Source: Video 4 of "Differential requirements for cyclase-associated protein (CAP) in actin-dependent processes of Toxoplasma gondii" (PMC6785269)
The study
The authors delete CAP, a predicted actin regulator, from the intracellular parasite Toxoplasma gondii, put back the whole gene or single isoforms, and test actin-dependent steps of the parasite's life in cultured host cells.

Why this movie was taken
It is one of a set of live recordings of four strains in an induced egress (host cell exit) assay. This strain, ∆CAP longCAP, lacks endogenous CAP and carries an HA-tagged copy that makes only the long isoform. The parasites express mCherry (red), a general fluorescent label that reports where they are; the human foreskin fibroblast host cells are not labelled. Parasites were grown for 30 h in the host cells, then imaged at 37°C on a Nikon Ti-E microscope. BIPPO (50 µM), a phosphodiesterase inhibitor that causes a strong calcium response in the parasite, was added at 0 s. Single panel; one image every 1.8 s, about 119 s on the printed clock. Scale bar 10 µm.

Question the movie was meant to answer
How do parasites with only long CAP behave over time after BIPPO is added, in position, grouping and movement?

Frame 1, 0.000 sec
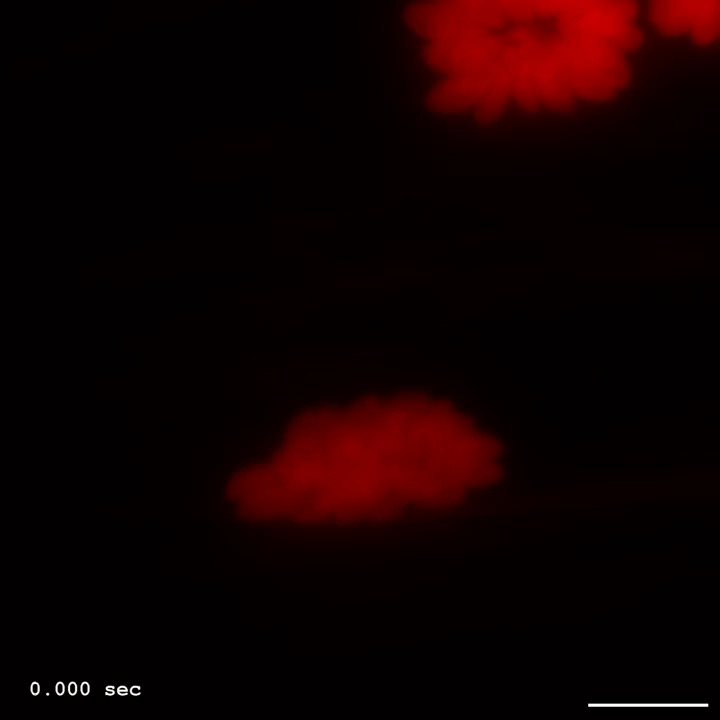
These Toxoplasma tachyzoites are still packed inside their host fibroblasts, before any visible response to BIPPO. mCherry reports the parasites only, so the host cells and the membrane of each parasitophorous vacuole, the compartment in which the parasites multiply, have to be inferred. One group forms a rosette, its members radiating like petals around a dim centre. That is the arrangement expected when daughters of repeated division stay joined at their posterior ends around a residual body. The lower group, about 23 µm long, is a compact, lobed mass whose individuals overlap too much to count; it may be a flattened vacuole or more than one pressed together. Part of another group lies at the field edge.

From other work, blocking phosphodiesterases raises cGMP, activating protein kinase G and releasing calcium. Micronemes then secrete adhesins and a perforin-like protein that helps break the vacuole membrane, while actin and myosin beneath the parasite's plasma membrane drive gliding out of the host. CAP binds actin monomers and is thought to help control their supply for filament assembly. The test is whether long CAP alone supports this sequence: do the parasites begin moving, break formation and disperse, and how quickly? With no stray parasites visible between groups, egress has not begun here.

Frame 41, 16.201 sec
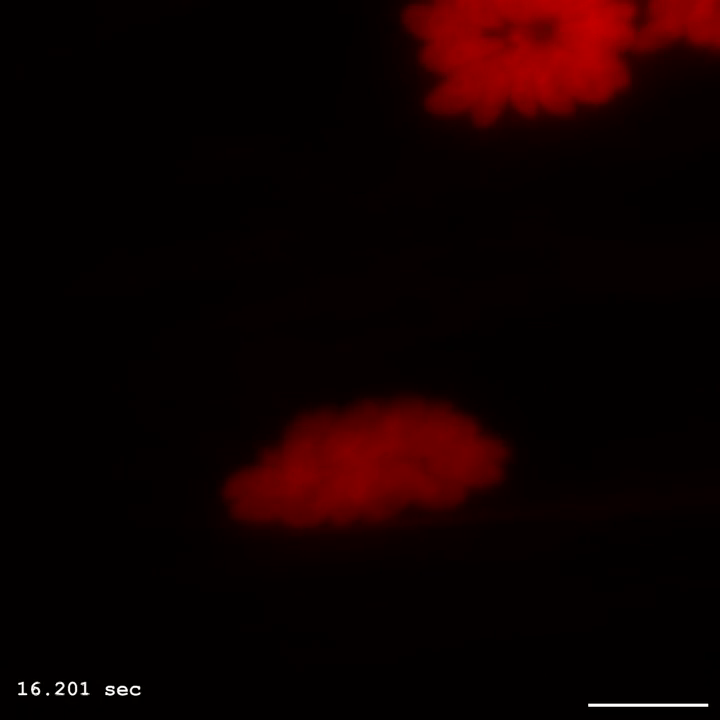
The first parasites to respond visibly are in the group at the field edge, where members now reach into the gap beside the rosette and almost touch it. This group kept its outline through 12.6 s and changed only by 16.2 s, so the shift is sudden after a quiet lag. That timing fits parasites switching on gliding once the calcium signal has triggered microneme secretion, and would mean that long CAP supports at least the start of movement. Loosening or rupture of the vacuole could also let parasites shift, and most of this group lies out of view.

The other two groups hold together. The rosette keeps its petals and dim centre, with only small adjustments, while the lower mass has lengthened by roughly 1 µm with its members still in place, perhaps from slight relaxation of the packing or a change in focus. No parasite has clearly left a group, so egress is at most beginning, and the vacuoles are not responding in step.

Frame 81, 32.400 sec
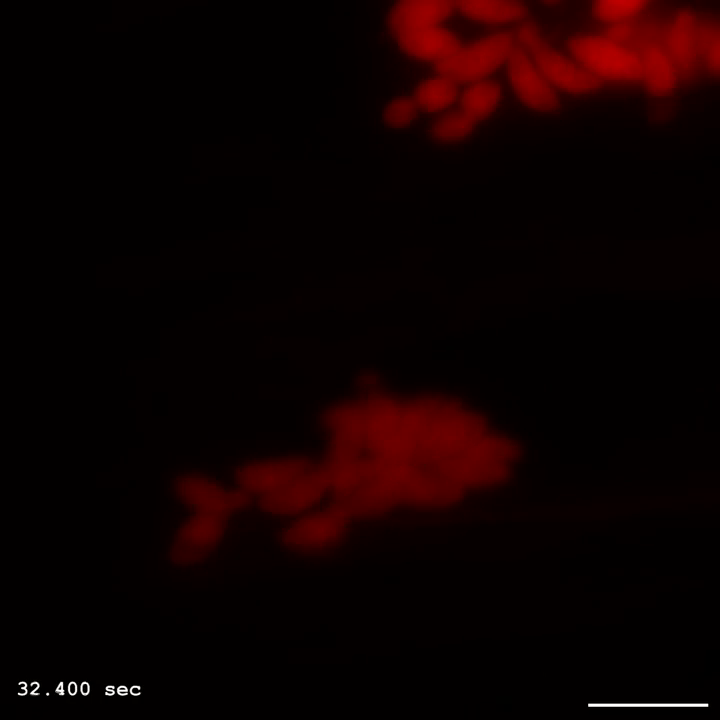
All three groups are now breaking up, so parasites with only long CAP can leave formation within about half a minute of BIPPO. The edge group loosens further first, with separate parasites visible by 23.4 s. By 25.2 s a parasite juts from one end of the lower mass, and others follow through the same end, the leaders now about 4–5 µm beyond the old border. This directed, file-like exit favours gliding over passive spilling, which supports the earlier reading. A local breach in the vacuole, or the shape of the host cell, may set the route; a faint parasite also emerges from the upper side.

The rosette holds through 27.0 s, its petals begin to slide outward at 28.8 s, and it has fallen apart by 32.4 s. Its members now point in different directions, so they have probably detached from the residual body. On its outer side, two parasites each push out a small tip by 30.6 s that has swollen into a front lobe about as large as the rear by 32.4 s, with a waist between. For the better resolved one the waist stays put as the front grows, which suggests bodies squeezing through tight openings. Membrane rupture probably came first, but neither it nor passage out of the unlabelled host can be seen.

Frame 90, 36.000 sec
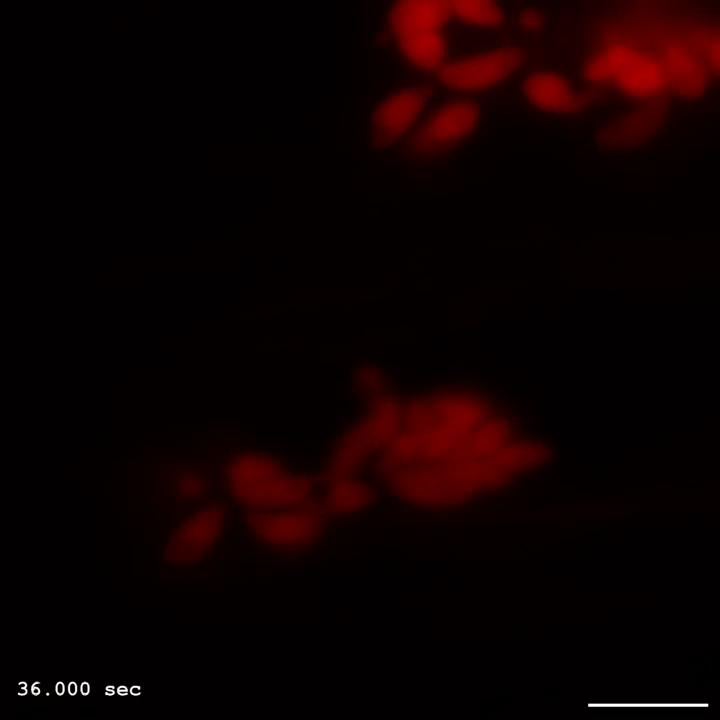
Parasites are now leaving one by one, and two at the rosette's outer side finish squeezing through tight openings. In one, the rear lobe has shrunk and the front grown large by 34.2 s, and by 36.0 s it is a spindle with a thin trailing tip. Its waist has kept the same place to within about 0.5 µm since 30.6 s while the body passed through it, which tilting would not readily do. Its neighbour is already a single rod. In other work, tachyzoites are transiently constricted as they enter host cells through a tight ring (PMC6893294); which membrane pinches them here cannot be told. Another parasite nearby has a narrow tail.

The departing rosette uncovers a round body about 2 µm across near its old centre, visible from 34.2 s. It is probably the residual body, which other work shows is left behind at egress (PMC6372287).

The lower group splits further. Gaps separate the exiting file from a core where individuals are now distinct, a curved parasite lines its flank, and another tip advances about 2.5 µm at the opposite end, so escape uses more than one route. Movement is uneven: one leader barely advances while a parasite below the edge group swings out within 1.8 s, consistent with individually powered gliding on long CAP alone.

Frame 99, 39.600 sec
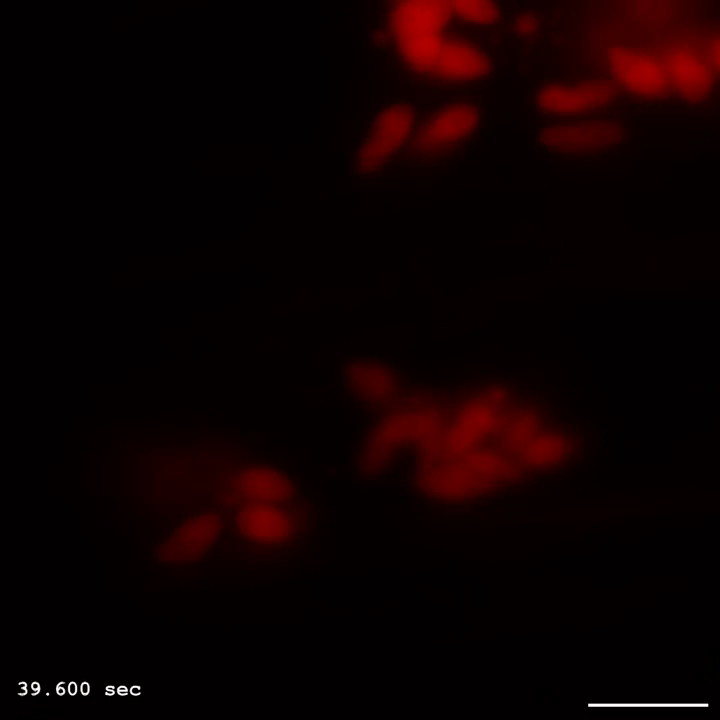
The parasites are now travelling apart under their own power. The lower group has divided: the exiting members have drawn clear of the core, opening a gap of about 5 µm. A parasite that bridged the two joins the leaders by 37.8 s, and another fades to a blur, probably climbing out of the focal plane, so the smaller count does not mean lysis. The core loosens the other way, its opposite tip advancing about 2 µm, while the curved parasite arches back over the core. Members of one vacuole thus head in different directions, which passive outflow through a single breach would not easily explain.

Below the edge group, one parasite travels about 4 µm in 3.6 s, within the usual gliding range, while a rosette neighbour hardly moves, so long CAP supports fast but unsynchronised motility. The narrow-tailed parasite becomes a full rod without its broad end advancing, so my reading of outward squeezing there is weakened; reversal, tilting or overlap would fit too.

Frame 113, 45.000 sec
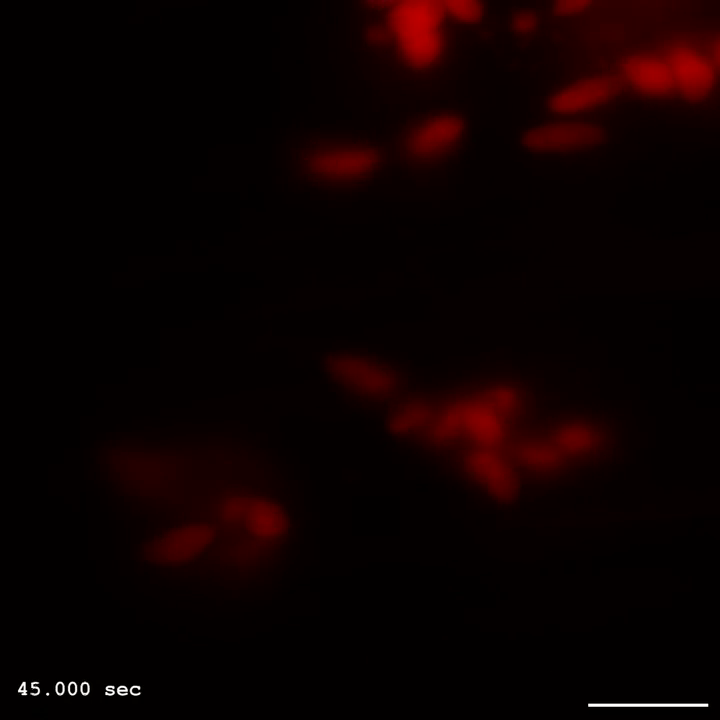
The lower group's core is now coming apart in several directions at once, so motility on long CAP has spread to parasites that had stayed behind. Its far tip advances another 2–3 µm, opening gaps within the core, and one member points out at a new angle by 45.0 s. The parasite on the upper side lengthens into a full rod as its leading tip moves about 2 µm outward, probably because it levels into the focal plane as it glides. The arched parasite loses its curve by 41.4 s, so the bend was a transient flexion or an overlap of two bodies.

The two parasites that squeezed out at the rosette's outer side now behave differently. The leader covers about 4 µm in 5.4 s while swinging its long axis round, consistent with the curved gliding known in tachyzoites; its neighbour manages only about 1 µm. The probable residual body keeps its place and brightness at the rosette's old centre. Among the earlier leaders of the lower group, one round profile shrinks and disappears by 43.2 s beside a narrow remnant, while a blurred signal extends farther out. Tilting or climbing out of focus is likelier than lysis.

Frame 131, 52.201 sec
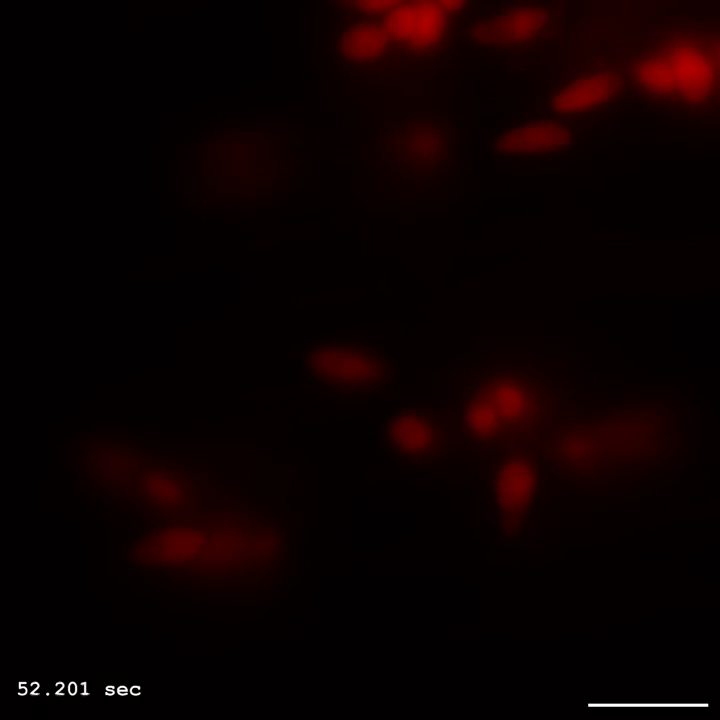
The last cluster of the lower group has now come apart into single parasites, so long CAP has carried this vacuole's members to near-complete dispersal within a minute of BIPPO. By 48.6 s clear gaps separate one round profile, a touching round pair and a tapered parasite. The round ones are probably standing nearly end-on. The tapered one moves about 2–3 µm away from the old core, its narrow tip leading; this could be a constriction at a membrane or simply tilting. Members at the far tip blur as their signal extends outward by 52.2 s.

The leader that left the rosette's outer side travels roughly 8–9 µm in 7.2 s while fading, fastest early on, whereas its neighbour fades nearly in place. Both are probably gliding or tilting out of focus, since lysis would not explain a displaced signal. The rosette's remaining cluster releases another member: a small tip that had shown beside it since about 36 s, almost still, swells into a full-width parasite by 52.2 s, so a stalled exit has resumed. Another parasite slides over the old rosette centre and across the residual body. The edge-group parasite that swung out earlier advances a further 2.3 µm while the rod beside it barely moves, so motility remains unsynchronised.

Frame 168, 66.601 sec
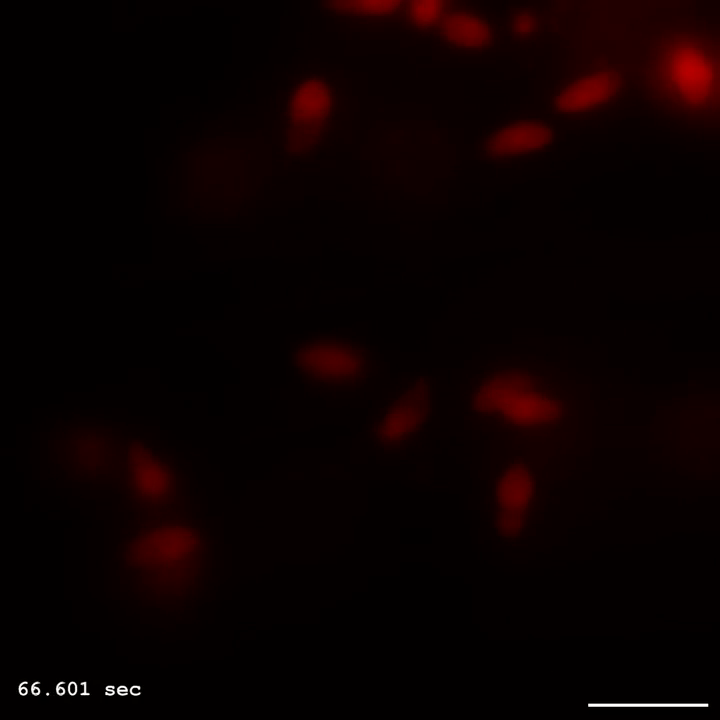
Individual parasites are still leaving, and the one just released from the rosette gives the clearest sign of squeezing in this interval. It is a full rod at 54.0 s, puts a small front lobe beyond a waist at 55.8 s, and by 57.6 s the front is the large lobe and the rear the small one. The waist shifts by no more than about 1 µm while the body's centre advances about 2 µm, so a narrow opening explains it better than tilting. The parasite covers about 5 µm between 52.2 and 59.4 s, then slows as a thinner, dim extension appears ahead of it, either a second constriction or a front dipping out of focus.

In the lower group, the tapered parasite's narrow tip rounds into a small second lobe, yet between 54.0 and 66.6 s neither lobe grows much at the other's expense. It may be stalled partway, perhaps because traction barely exceeds the resistance, or it may be tilted or overlapped by another parasite.

The touching round pair and a nearby single round profile open into elongated bodies, supporting the end-on reading. A parasite glides about 3.5 µm across the old rosette centre, away from the edge group, and uncovers the residual body again, while neighbouring rods shift only about 1 µm. Long CAP therefore still supports bursts of movement separated by pauses.

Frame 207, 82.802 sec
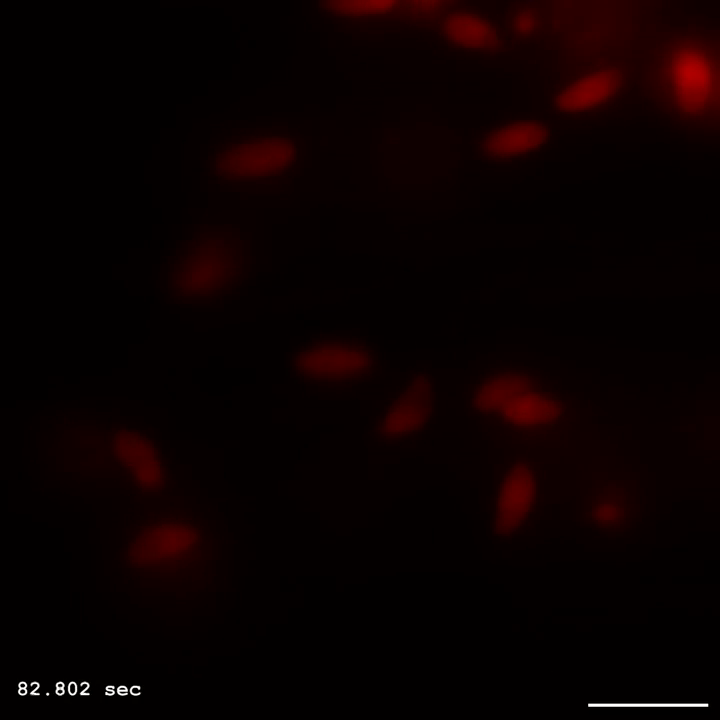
Most parasites have now settled while a few keep gliding, so movement on long CAP persists well past a minute after BIPPO but comes in bursts. The rosette parasite with the dim front restarts after 68.4 s, travels about 5 µm while turning its long axis, then nearly halts by 77.4 s. Its front brightens to full width as the rear follows, which suits either a constriction passing along the body or a tilted parasite levelling out. Nearby, a faint, blurred parasite moves about 8 µm and sharpens by 82.8 s. It is probably the rosette leader that faded earlier, which would support loss of focus over lysis.

In the lower group, the waisted parasite becomes a full rod without either end advancing, so a stalled squeeze there is less likely. Farther along, among the earlier leaders, a tapered parasite shows the opposite: its centre creeps forward about 1.5 µm while the narrow front widens to full breadth, the rear dwindles and a waist stays between them. This suggests a slow constriction, taking some 15 s where the rosette parasites took a few seconds. A small new profile by 82.8 s is probably a parasite tip entering focus.

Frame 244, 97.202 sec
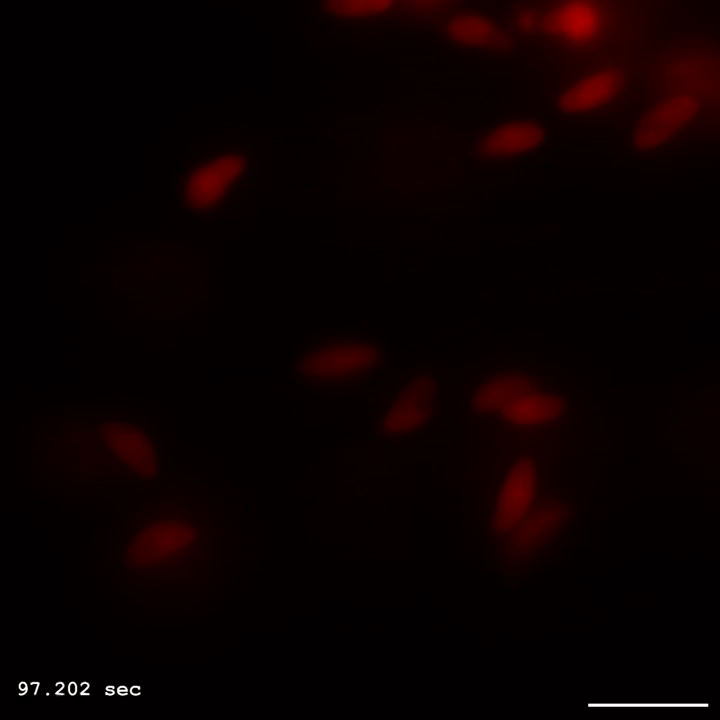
Gliding on long CAP is still going more than 90 s after BIPPO, but now in a minority of parasites, and much of it runs through the depth of the culture. The small profile that appeared last interval lengthens into a full rod, travels about 4 µm by 90.0 s, then slides past a stationary neighbour and blurs, confirming that it was a parasite tip entering focus. Near the edge group, a bright, nearly end-on parasite holds until 86.4 s, then levels into a rod and moves about 4 µm away. The haze it leaves is probably another parasite out of focus. A further bright, round profile emerges nearby.

Another parasite glides about 4 µm along a curve, turning its long axis. By 97.2 s its front is broad and its rear narrow, either a constriction or uneven tilt. The faint parasite beyond it spreads into a lingering, displaced haze, favouring defocus over lysis. Most others shift by 1 µm or less, so pauses dominate, whether from fading signalling, poor traction or obstruction.

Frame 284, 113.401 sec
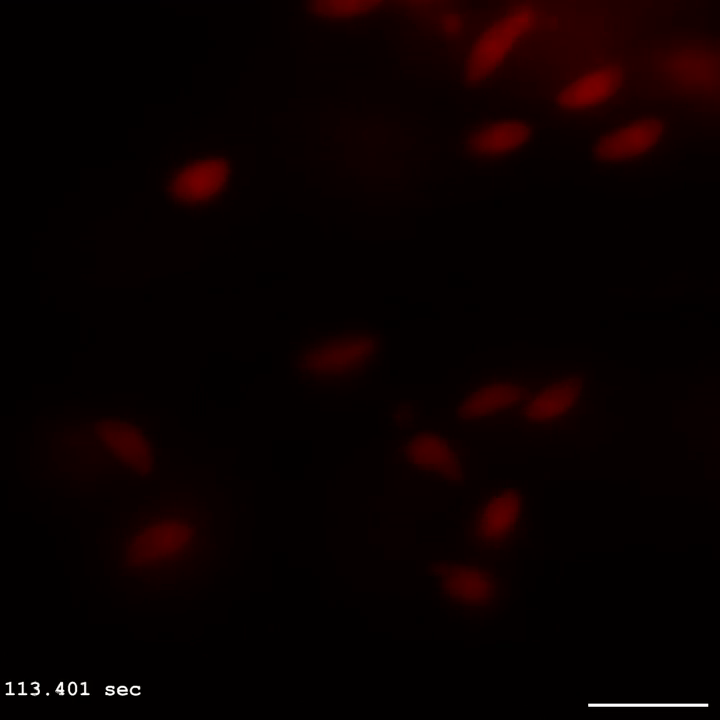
Parasites with only long CAP are still restarting gliding nearly two minutes after BIPPO, so the pauses seen earlier do not mark permanent arrest. In the lower group, a dim parasite curves about 6–7 µm past a bright neighbour by 104.4 s, then slows as its profile shortens, probably tilting. Two overlapping parasites slide apart in opposite directions.

Another parasite sinks or climbs out of focus by 102.6 s, leaving a faint spot about 2 µm wide that stays put; the spot could be one end of it, or debris such as residual body that it had covered. A round profile appears beside the bright neighbour about 10 µm away while the fading one is still visible at 100.8 s, so these are two parasites, the new one moving up or down through the depth. The new arrival first points a narrow tip ahead, then lengthens, and by 113.4 s has a broad front and narrow rear after travelling about 5 µm. The narrow part stays in roughly the same place, which fits passage through a tight opening, though changing tilt remains possible.

Between the edge group and the old rosette centre, the bright end-on parasite levels into a rod after 104.4 s and glides about 7 µm, straight over the residual body. Several others barely move.

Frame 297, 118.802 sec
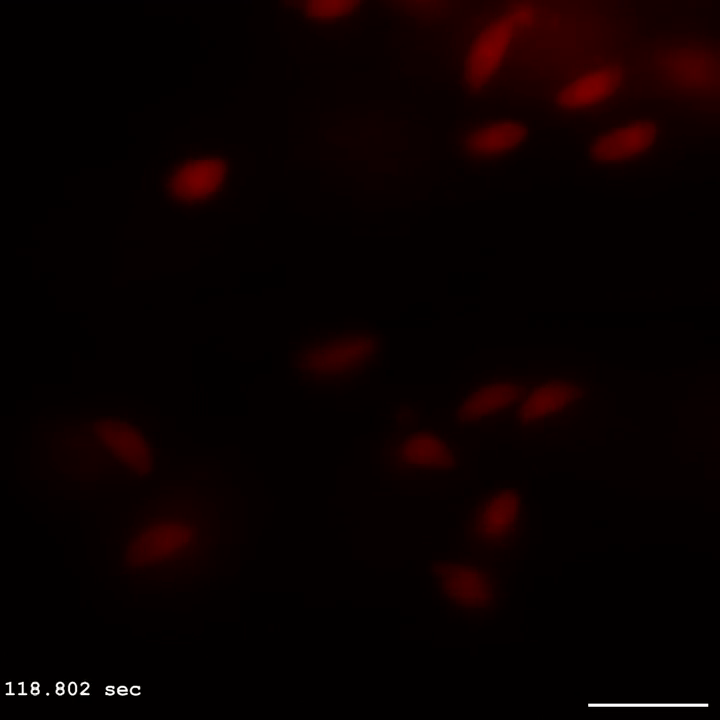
Most parasites are pausing as the recording ends, with the earlier fast gliding reduced mostly to movements of about 1 µm or less. The rod that had glided over the old rosette centre creeps forward by only about 0.7 µm, and its rear thins into a narrow, slightly bent extension ending in a small knob. The knob lies within about 1 µm of where the residual body had sat, so it is probably that body showing beside the rear rather than part of the parasite; a tilted or pinched rear remains possible. A neighbour at the field edge withdraws by about 2 µm, and a small nearby tip leaves focus.

In the lower group, one of the adjoining rods advances about 1 µm by 115.2 s, then returns by 117.0 s, perhaps failing to hold traction. A parasite with a broad front pivots, and its narrow rear swings and shortens; for this parasite, tilting now looks at least as likely as squeezing.

The parasites stay dispersed and keep their mCherry, so long CAP alone supports dispersal from the vacuoles within this window; whether speed is fully normal needs the other strains.

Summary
Toxoplasma tachyzoites leave host cells by gliding, powered by actin and myosin beneath their plasma membrane. In other work, BIPPO blocks cyclic-nucleotide breakdown and activates protein kinase G (PMC6372287), and the calcium response triggers microneme secretion, vacuole rupture and motility. Here, parasites with only long CAP begin in tight groups, one of them a rosette, and show no clear response through 14.4 s. The edge group shifts by 16.2 s, a parasite juts from the lower group by 25.2 s, and the rosette begins to open at 28.8 s and is apart by 32.4 s. Parasites then leave singly, in several directions, some with a waist that stays put while the body passes through it. The lower group has divided by 39.6 s and is almost fully dispersed by 52.2 s. A probable residual body stays at the rosette's old centre. Gliding continues as bursts of roughly 4–9 µm separated by pauses, often with tilting or movement through focus. Restarts continue past 100 s, but most parasites are pausing by 118.8 s, scattered and still carrying mCherry.

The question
The movie answers the question clearly for this field. After BIPPO, long-CAP-only parasites break formation out of step, disperse as individuals and glide intermittently. Grouping is intact at 0 s, breaking between 16.2 and 36.0 s and largely lost by 52.2 s; the frames from 82.8 to 118.8 s show scattered parasites, some moving and many paused. Directed, divergent paths favour active motility over passive spilling.

It answers only partly whether egress is complete or normal. Vacuole and host membranes are unlabelled, so dispersal need not mean host exit, and many parasites end near their old vacuole. In the companion recordings, one field each, vacuoles with the whole gene restored start opening at about 18–29 s, much like these, while the main vacuole without CAP holds until about 60 s and two large vacuoles with only short CAP until about 54 and 83 s. That suggests near-normal timing on long CAP, but so few vacuoles cannot prove it.

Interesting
1. Vacuoles in one field start 4–13 s apart (16.2, 25.2 and 28.8 s). Calcium threshold, parasite number or membrane rupture may differ between vacuoles. The stagger is fairly certain, its cause unknown. A calcium sensor plus a vacuole-membrane marker would show which step varies.

2. Some parasites barely move for over a minute while neighbours glide: one early leader of the lower group and one rod near the edge group keep nearly the same place from 52.2 to 118.8 s. They could lack traction, be held by the host cell, or have fading signalling. I am fairly confident of the pausing, assuming the same individuals are followed. Tracking with calcium, actin and host-membrane reporters across all strains would test this.

3. Several parasites seem to squeeze through small openings. Confidence is fair for the rosette parasites at 30.6–36.0 and 55.8–57.6 s, where the front lobe grows as the rear shrinks across a nearly fixed waist, and low for cases such as the lower-group parasite at 66.6 s, where tilt or overlap would look similar. Fast three-dimensional imaging with labelled membranes would show which membrane grips them.

4. A still, round body about 2 µm across remains where the rosette's centre was from 34.2 s to about 100 s, when another parasite covers it. It is probably the residual body, left behind at egress as in other work (PMC6372287); a similar spot remains in the recording with the whole gene restored. An actin or residual-body marker would confirm it.

